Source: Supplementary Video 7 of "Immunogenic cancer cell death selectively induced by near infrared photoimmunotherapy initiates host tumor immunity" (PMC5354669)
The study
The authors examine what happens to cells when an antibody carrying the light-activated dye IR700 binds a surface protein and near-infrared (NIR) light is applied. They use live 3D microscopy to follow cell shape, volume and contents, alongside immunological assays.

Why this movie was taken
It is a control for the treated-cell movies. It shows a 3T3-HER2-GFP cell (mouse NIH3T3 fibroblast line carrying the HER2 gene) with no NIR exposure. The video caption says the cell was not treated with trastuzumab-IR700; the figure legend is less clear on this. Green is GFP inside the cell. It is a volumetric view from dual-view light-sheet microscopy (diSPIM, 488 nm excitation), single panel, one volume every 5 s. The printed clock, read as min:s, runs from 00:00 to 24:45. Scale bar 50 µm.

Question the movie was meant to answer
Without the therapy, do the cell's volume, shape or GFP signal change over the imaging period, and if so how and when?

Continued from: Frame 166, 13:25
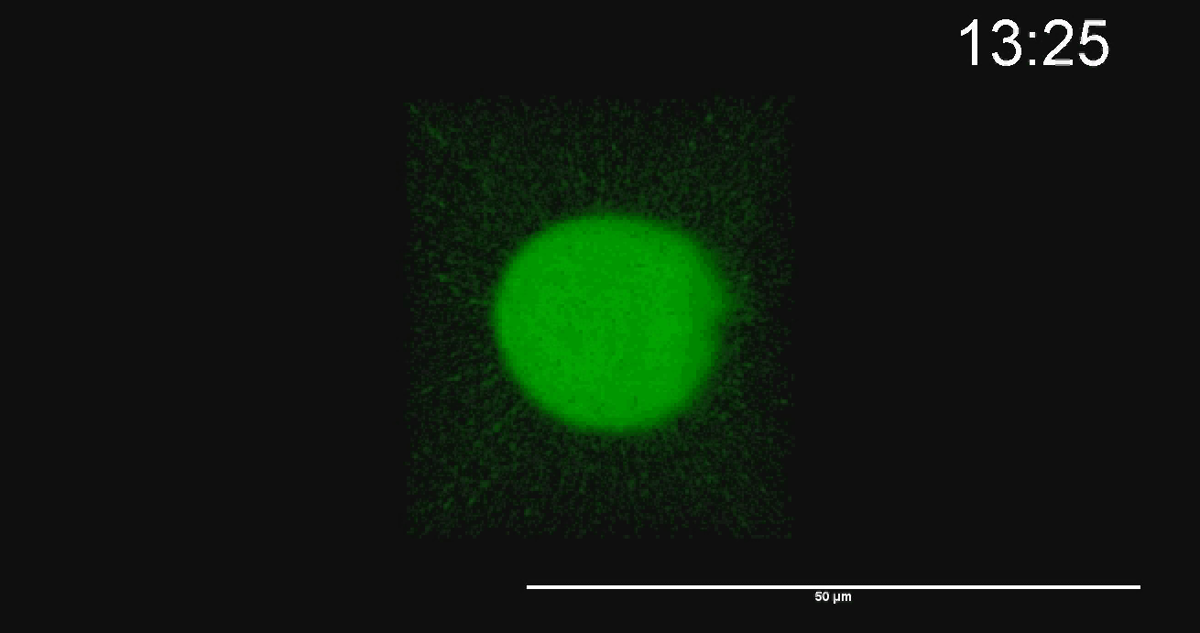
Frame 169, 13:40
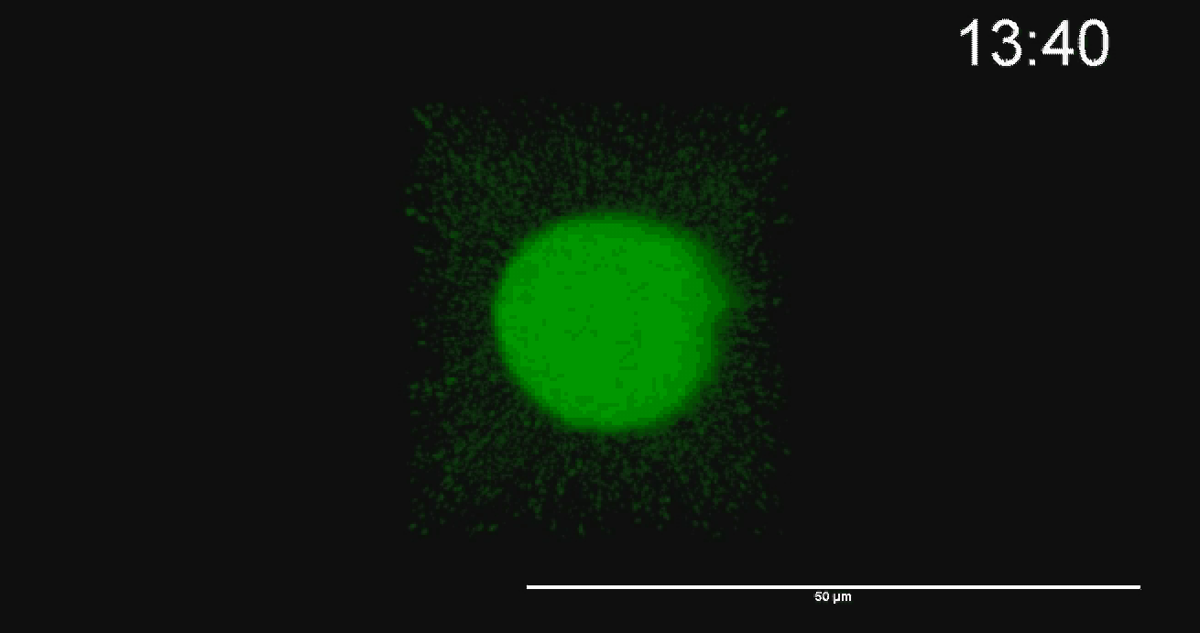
The fibroblast shows no visible response over these 15 s: it keeps its volume and holds its GFP. The body's edges stay in place to within about 0.2–0.3 µm and no halo of escaped protein forms, so the membrane still shows no sign of a breach or of water entry.

The tapered point looks sharper at 13:40, with a clearer indentation beneath it, and the indentation is already hinted at by 13:35. The cell could be tightening its cortex there, but most of the change comes in the single volume where GFP detail flattens, again about two minutes after the last such step, so encoding is the likelier cause. The same step blunted the point earlier, so its shape in these volumes is not a reliable readout of protrusion or retraction.

The paired brighter GFP patches persist at 13:30, weaken by 13:35 and are lost at 13:40, which adds nothing for or against a GFP-poorer interior.

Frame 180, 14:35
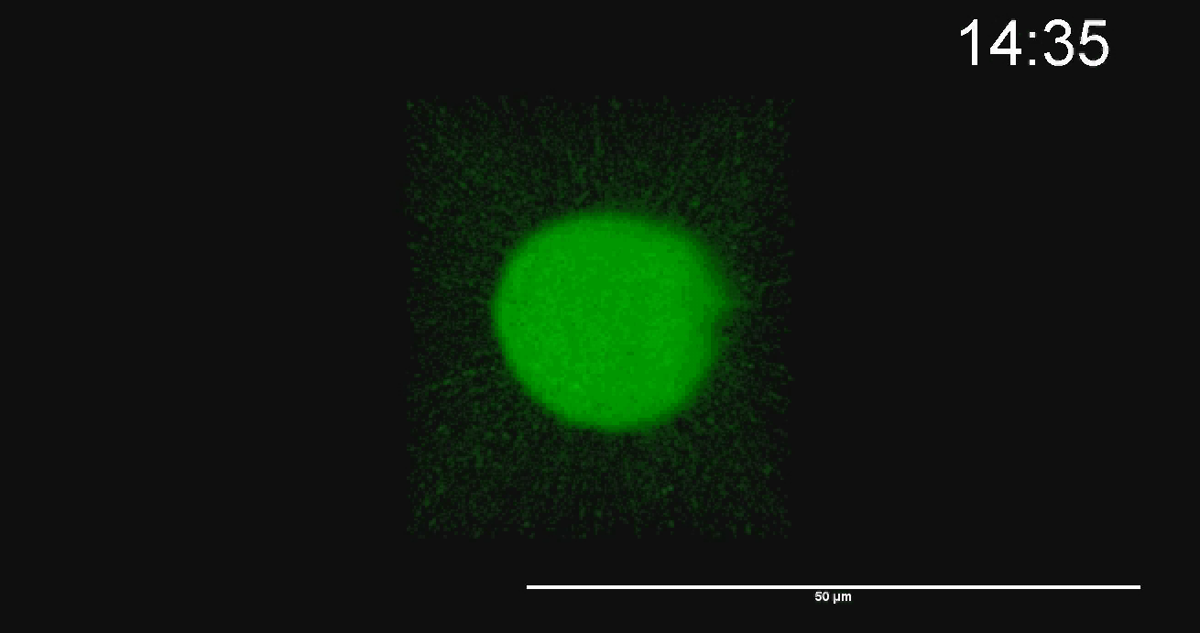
The fibroblast shows no clear response over these 55 s: it keeps its water balance and holds its GFP. The body's edges stay within about 0.2–0.3 µm of where they were, and no halo of escaped protein forms, so continued 488 nm scanning still causes no visible swelling or leakage. GFP is as bright as before 13:40 once fine detail returns, again with no obvious bleaching.

The tapered point stays on the same flank. The indentation beneath it softens at 13:50 but is visible again from 14:00 to 14:15 in more detailed volumes, so encoding alone probably does not explain the notch at 13:40; it is more likely a lasting, shallow feature of the cell surface. It does not deepen, which gives no support to active cortical tightening. The tip looks slightly finer and longer at 14:35, but by no more than its usual flicker, so this is not evidence of protrusion.

The faint paired GFP patches also return, still too weak to identify a nucleus between them.

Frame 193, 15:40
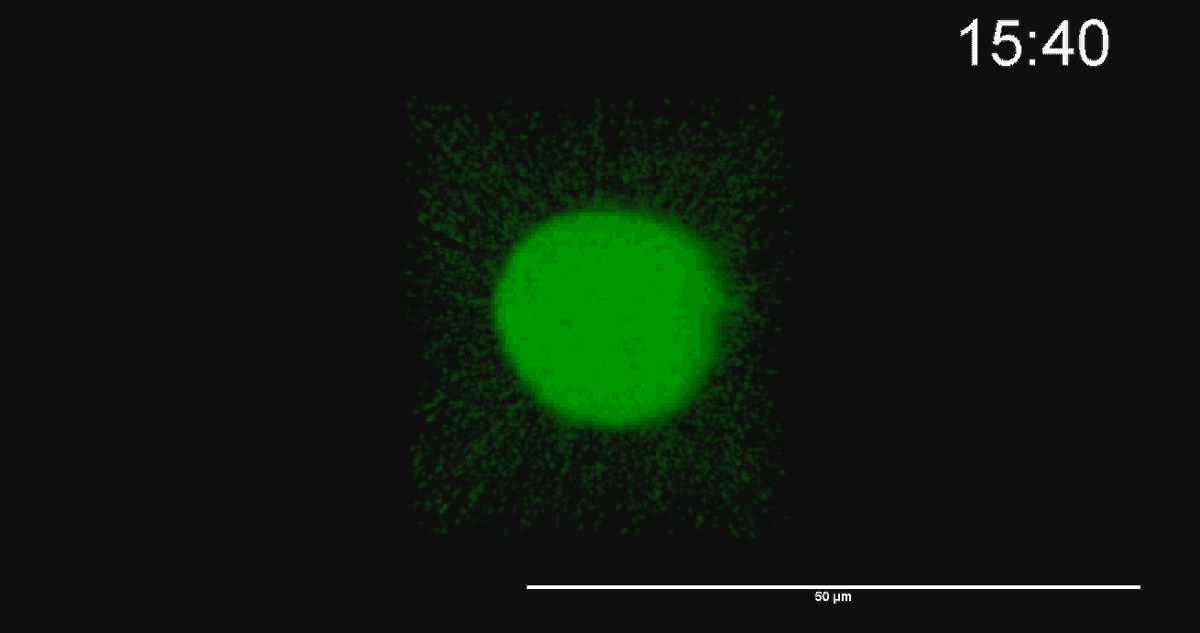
The fibroblast keeps its GFP over these 65 s, and its outline neither grows nor shrinks measurably. The whole cell instead slides about 0.2–0.3 µm toward its upper edge, both upper and lower edges moving the same way, as they had begun to do just before. Such a slow, collective shift is probably passive settling or drift. No halo of escaped protein forms, so after more than 15 minutes of 488 nm scanning the membrane still shows no sign of leakage. GFP stays about as bright through 15:30, and its flattening at 15:40 comes two minutes after the last such step, so it fits encoding rather than bleaching or redistribution.

The tapered point stays on the same flank, and its slightly longer tip at 14:35 does not keep extending, so protrusion gains no support. The shallow indentation beneath it varies in clarity without deepening, still fitting a stable surface feature. GFP fades more gradually at this flank than at the opposite edge, probably because the cell thins toward the point, although uneven optical blur could do the same.

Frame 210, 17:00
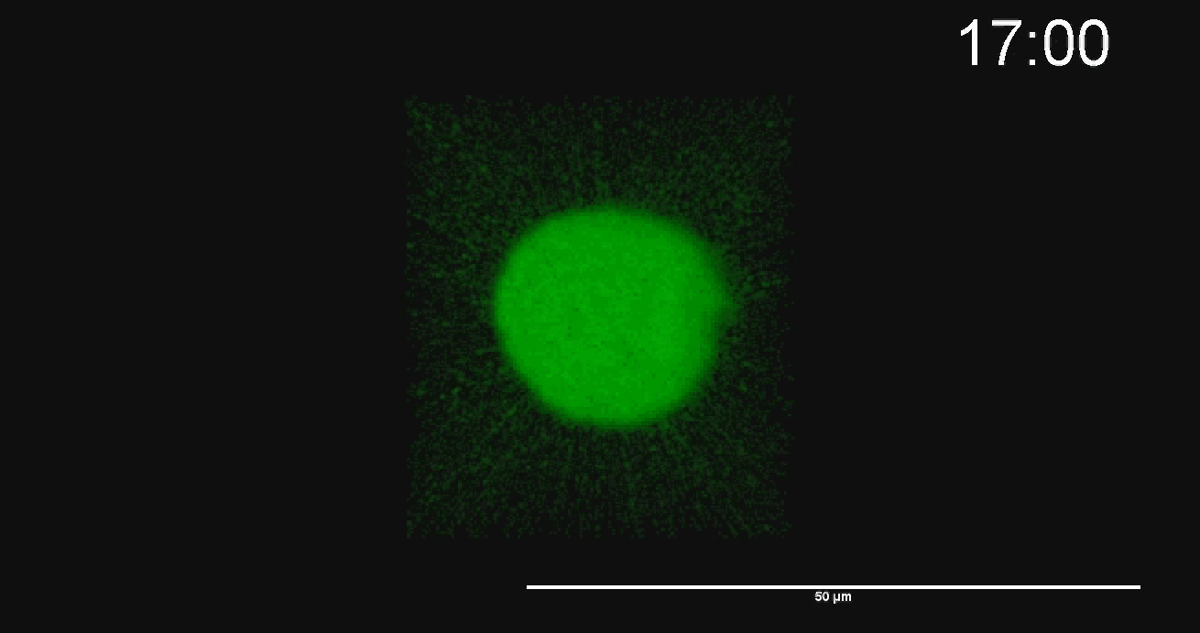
The fibroblast shows no clear response over these 80 s: it keeps its volume and its GFP. The body's edges stay within about 0.3 µm of where they were and no halo of escaped protein forms, so 17 minutes of 488 nm scanning have still produced no sign of water entry or membrane leakage. GFP regains its texture by 15:55 at about its usual brightness, which supports reading the flattening at 15:40 as encoding rather than bleaching.

The tapered point persists on the same flank with the shallow indentation beneath it. Its dim tip looks slightly shorter at 17:00, but within its earlier flicker, so retraction is not established.

From about 16:30, GFP again looks marginally brighter in a band just inside that flank, beside a slightly dimmer middle. Its repeated return to the same place favours a lasting difference in cell thickness or GFP content, but the contrast remains too weak to identify a nucleus or another organelle.

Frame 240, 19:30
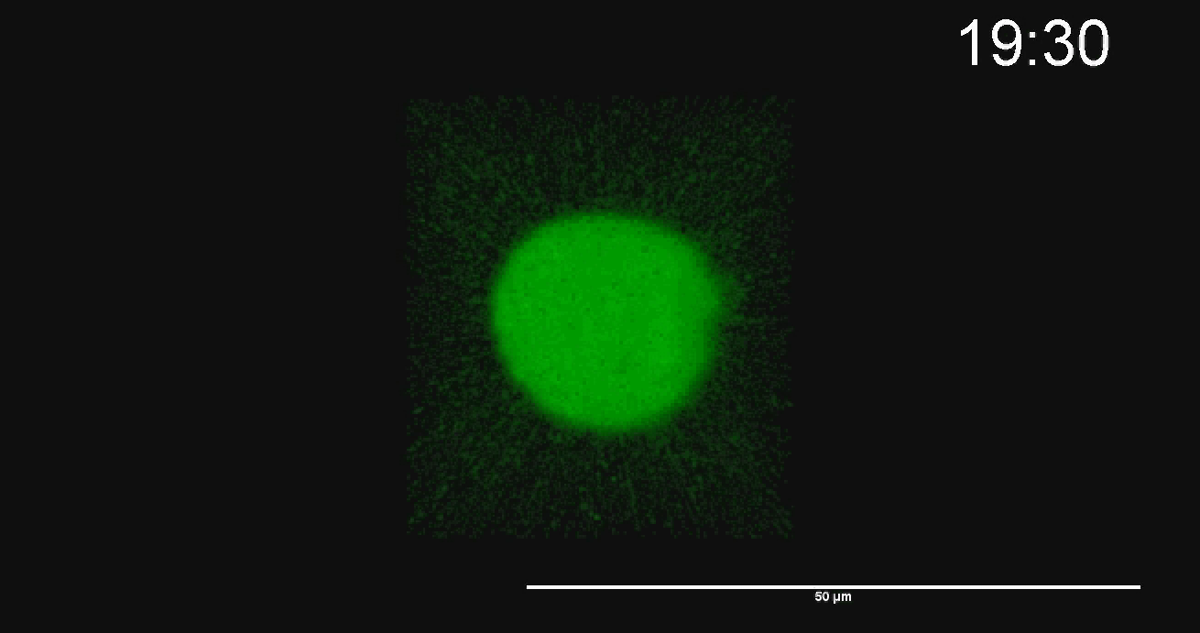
The fibroblast still regulates its volume and retains its GFP over these 150 s, and the main change is that the whole cell moves. From about 18:00 its upper and lower edges both travel about 0.4–0.5 µm the same way, undoing the earlier slide toward the upper edge, while its height stays the same within 0.1 µm and its outline's area within about 1%. It also slips about 0.25 µm farther from its point. Such a shift fits passive settling, drift or a small roll of a loosely held cell, not water entry or crawling. GFP is about as bright as before, with no halo outside.

Over the same volumes the point becomes broader and dimmer, and its brighter part lies nearer the shoulder above it, while the faintest tip keeps roughly its bearing. The shoulder itself flattens by only about 0.1 µm. The cell may be rolling slightly or remodelling its cortex there, but the point is dim and this needs to persist.

The brighter GFP band inside that flank fades at 17:50 and returns from 18:15, still compatible with a lasting difference in thickness.

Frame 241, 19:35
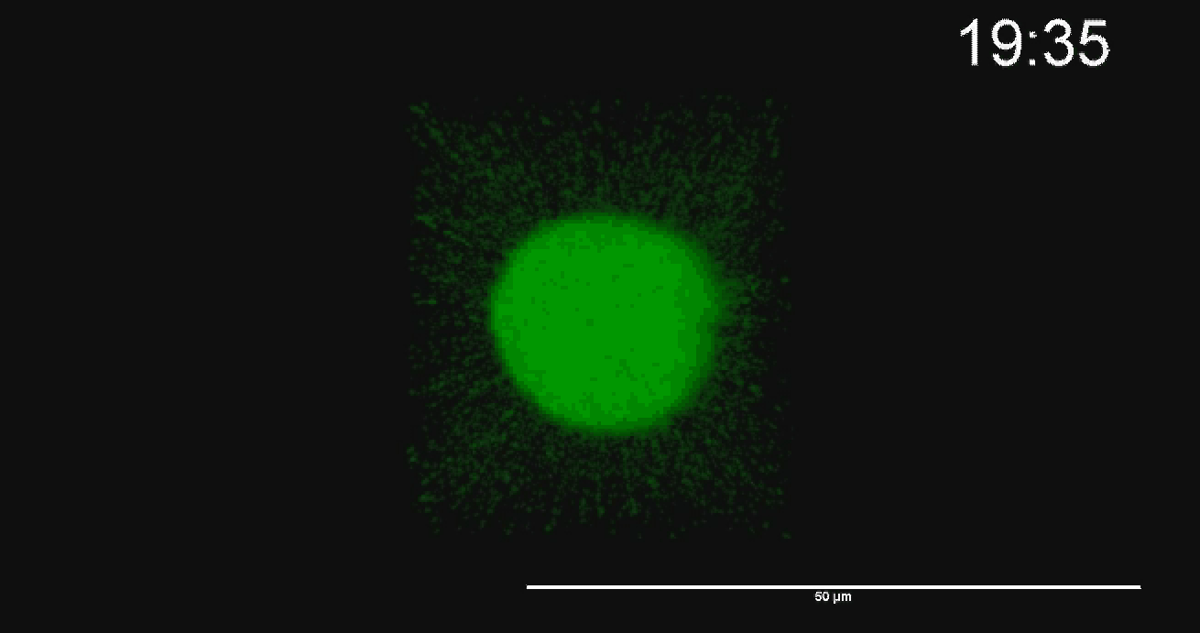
The fibroblast shows no visible response over these 5 s: it keeps its volume and its GFP. The body's edges stay within about 0.2–0.3 µm of where they were and no halo of escaped protein forms, so nothing suggests water entry or a breach. GFP flattens abruptly as the background coarsens, about two minutes after the last such step, which again fits encoding rather than bleaching or redistribution. The brighter band inside the point's flank disappears in the same step, so its loss says nothing about the cell's interior.

The cell stays where its recent sideways shift has brought it, and the tapered point remains broad, dim and near its shoulder. That is compatible with settling or slight rolling, but one heavily compressed volume adds little support for either.

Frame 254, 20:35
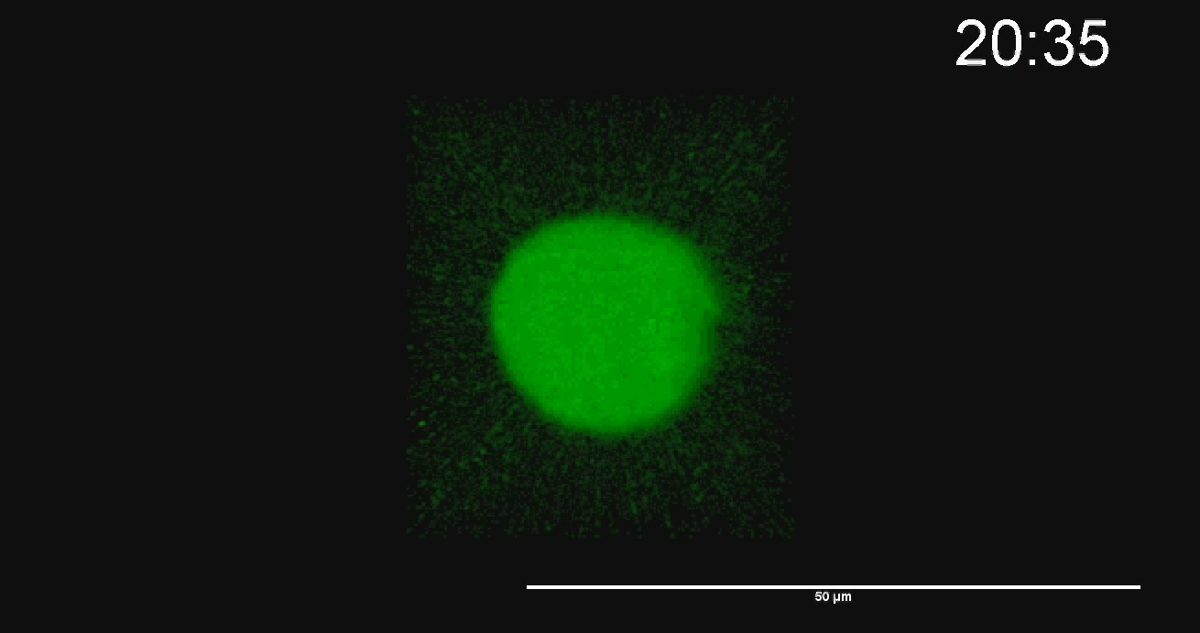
The fibroblast shows no clear response over this minute: it keeps its volume and its GFP. Its outline's area is steady and no halo of escaped protein forms. More than 20 minutes of 488 nm scanning have therefore produced no visible swelling or breach, and GFP regains its usual texture and brightness by about 19:55, again with no obvious bleaching.

The whole cell moves a further 0.1–0.2 µm in the direction of its recent shift and then comes to rest close to where it lay at 13:25, with its height unchanged. A slow excursion and return of the entire body points to passive settling or drift rather than a change in the outline.

The tapered point is outlined again by 20:20–20:35 as a short, dim bump with a faint tip and the shallow indentation beneath it, so the broadening at 19:35 was not the start of its retraction. The brighter GFP near that flank also returns faintly.

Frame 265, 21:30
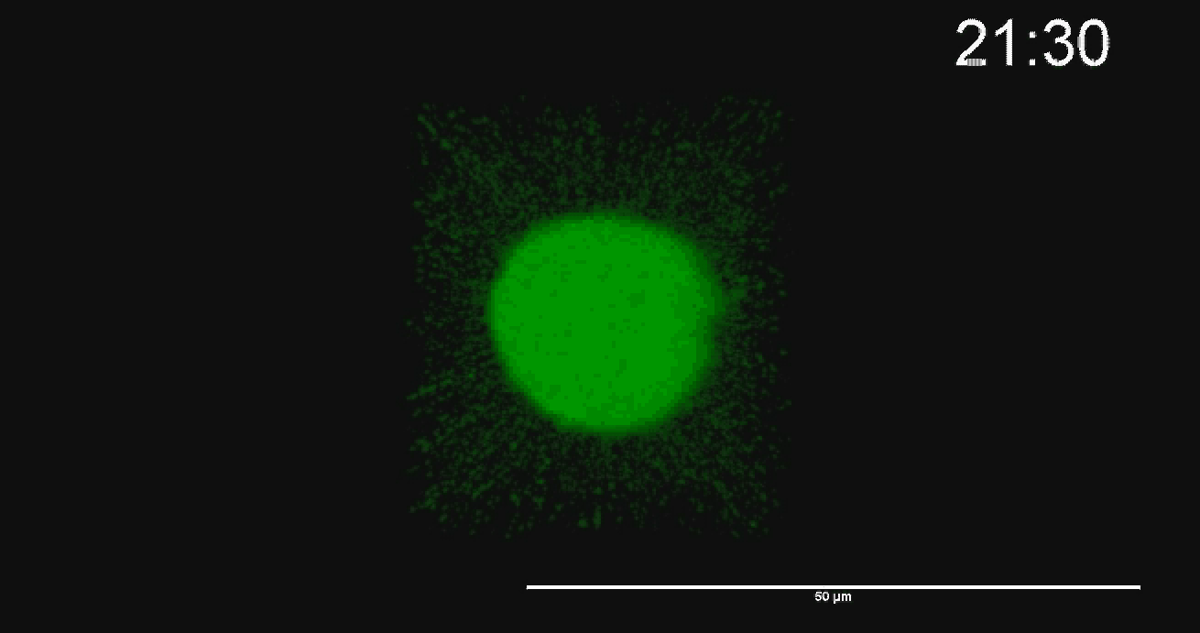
The fibroblast shows no clear response over these 55 s: it keeps its volume and its GFP. The body's edges stay within about 0.1–0.2 µm of where they were, the outline's area is steady, and no halo of escaped protein forms, so the membrane still shows no sign of a breach or of water entry. GFP stays about as bright through 21:20. Its flattening at 21:30 comes about two minutes after the last such step, which fits encoding rather than bleaching.

The sideways shift of the last few minutes has stopped, while the cell slips about another 0.1 µm away from its point. Slow drift or settling of a loosely held cell fits both better than active crawling, which would need a lamella.

The tapered point seems to reach farther at 21:00 as a faint wisp, but is short again by 21:10, so this is not evidence of protrusion. Its broad, dim look at 21:30 repeats that at 19:35 and is not evidence of retraction. GFP near that flank is again marginally brighter through 21:20, still compatible with uneven cell thickness.

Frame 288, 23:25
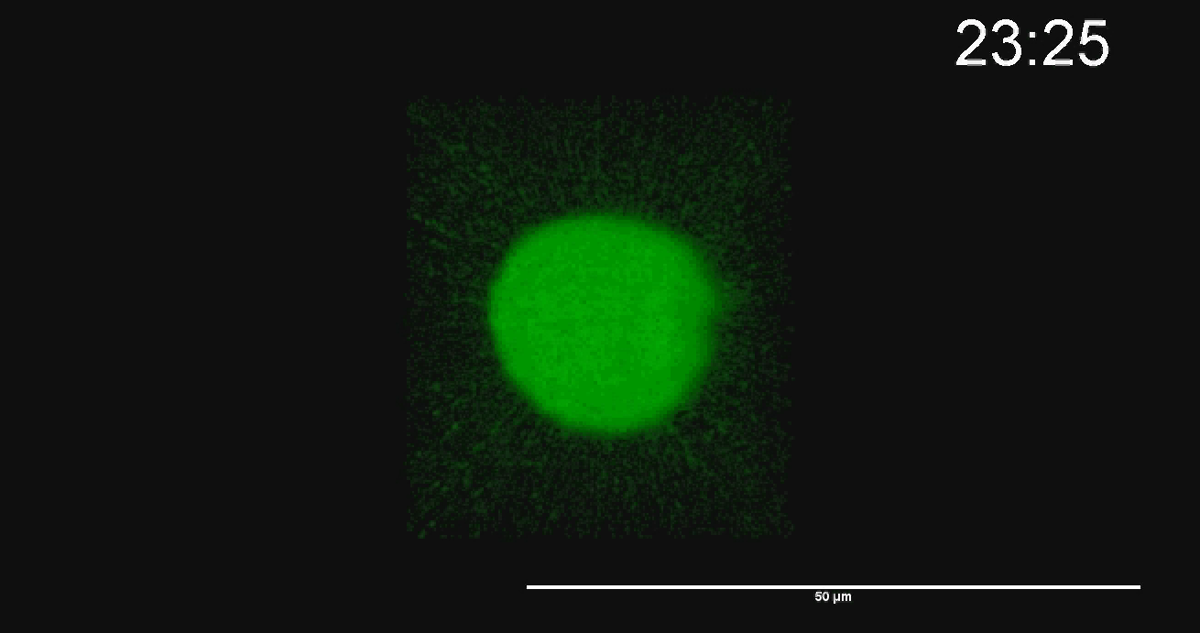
The fibroblast shows no clear response over these 115 s: it maintains its water balance and holds its GFP. The body's edges stay within about 0.1–0.2 µm of where they were and no halo of escaped protein forms, so more than 23 minutes of 488 nm scanning have caused no visible swelling or breach. The outline's area, which fell slowly over roughly the first 13 minutes, is now flat, so the cell has reached a steady size in this view. GFP regains its texture by 21:50 at about its usual brightness, so its flattening at 21:30 was not bleaching.

The cell also stays almost in place, in keeping with completed settling.

The tapered point is a short bump at 21:50–22:10, then looks softer and dimmer from 22:30, with its tip fading into the background. Fine detail is present, but a similar softening before 19:35 reversed, so retraction is not established. The brighter GFP band inside that flank stays in place beside a slightly dimmer middle, still probably uneven cell thickness.

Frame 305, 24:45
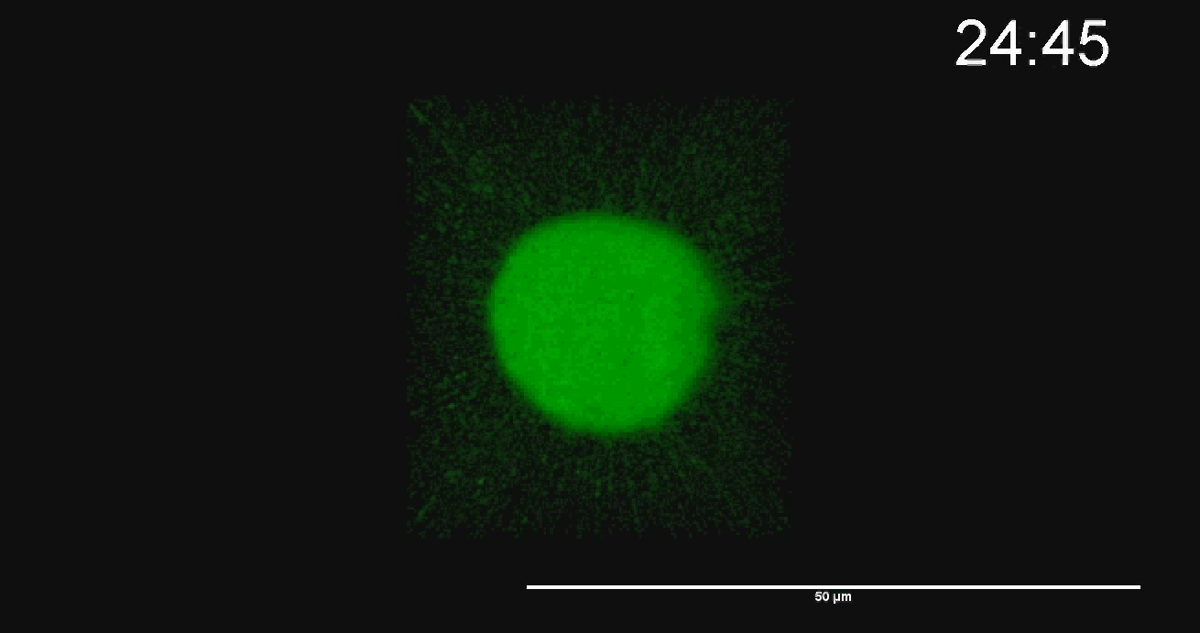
The fibroblast ends the recording without swelling or losing GFP: over these last 80 s its outline's area is steady and its edges stay within about 0.1 µm of where they were. No halo of escaped protein forms. GFP flattens at 23:40, on the usual two-minute encoding cycle, then regains its texture at similar brightness.

The tapered point shows again as a short, dim bump by 24:10–24:30, with the shallow indentation beneath it, so the softening from 22:30 was not completed retraction. Its brighter base is nevertheless lower than at the start.

Across nearly 25 minutes without NIR light, the cell's projected outline fell by about 7%, almost all before about 13:30, and its GFP brightness stayed within about 2%. After the early jump toward its point it crept back by about 1.5 µm, with a half-micrometre excursion to one side between about 13:30 and 20:30, probably passive movements. Mounting and 488 nm scanning alone therefore did not swell or visibly breach this membrane, though this is one cell. It neither spread nor divided, so why it was rounded remains unknown.

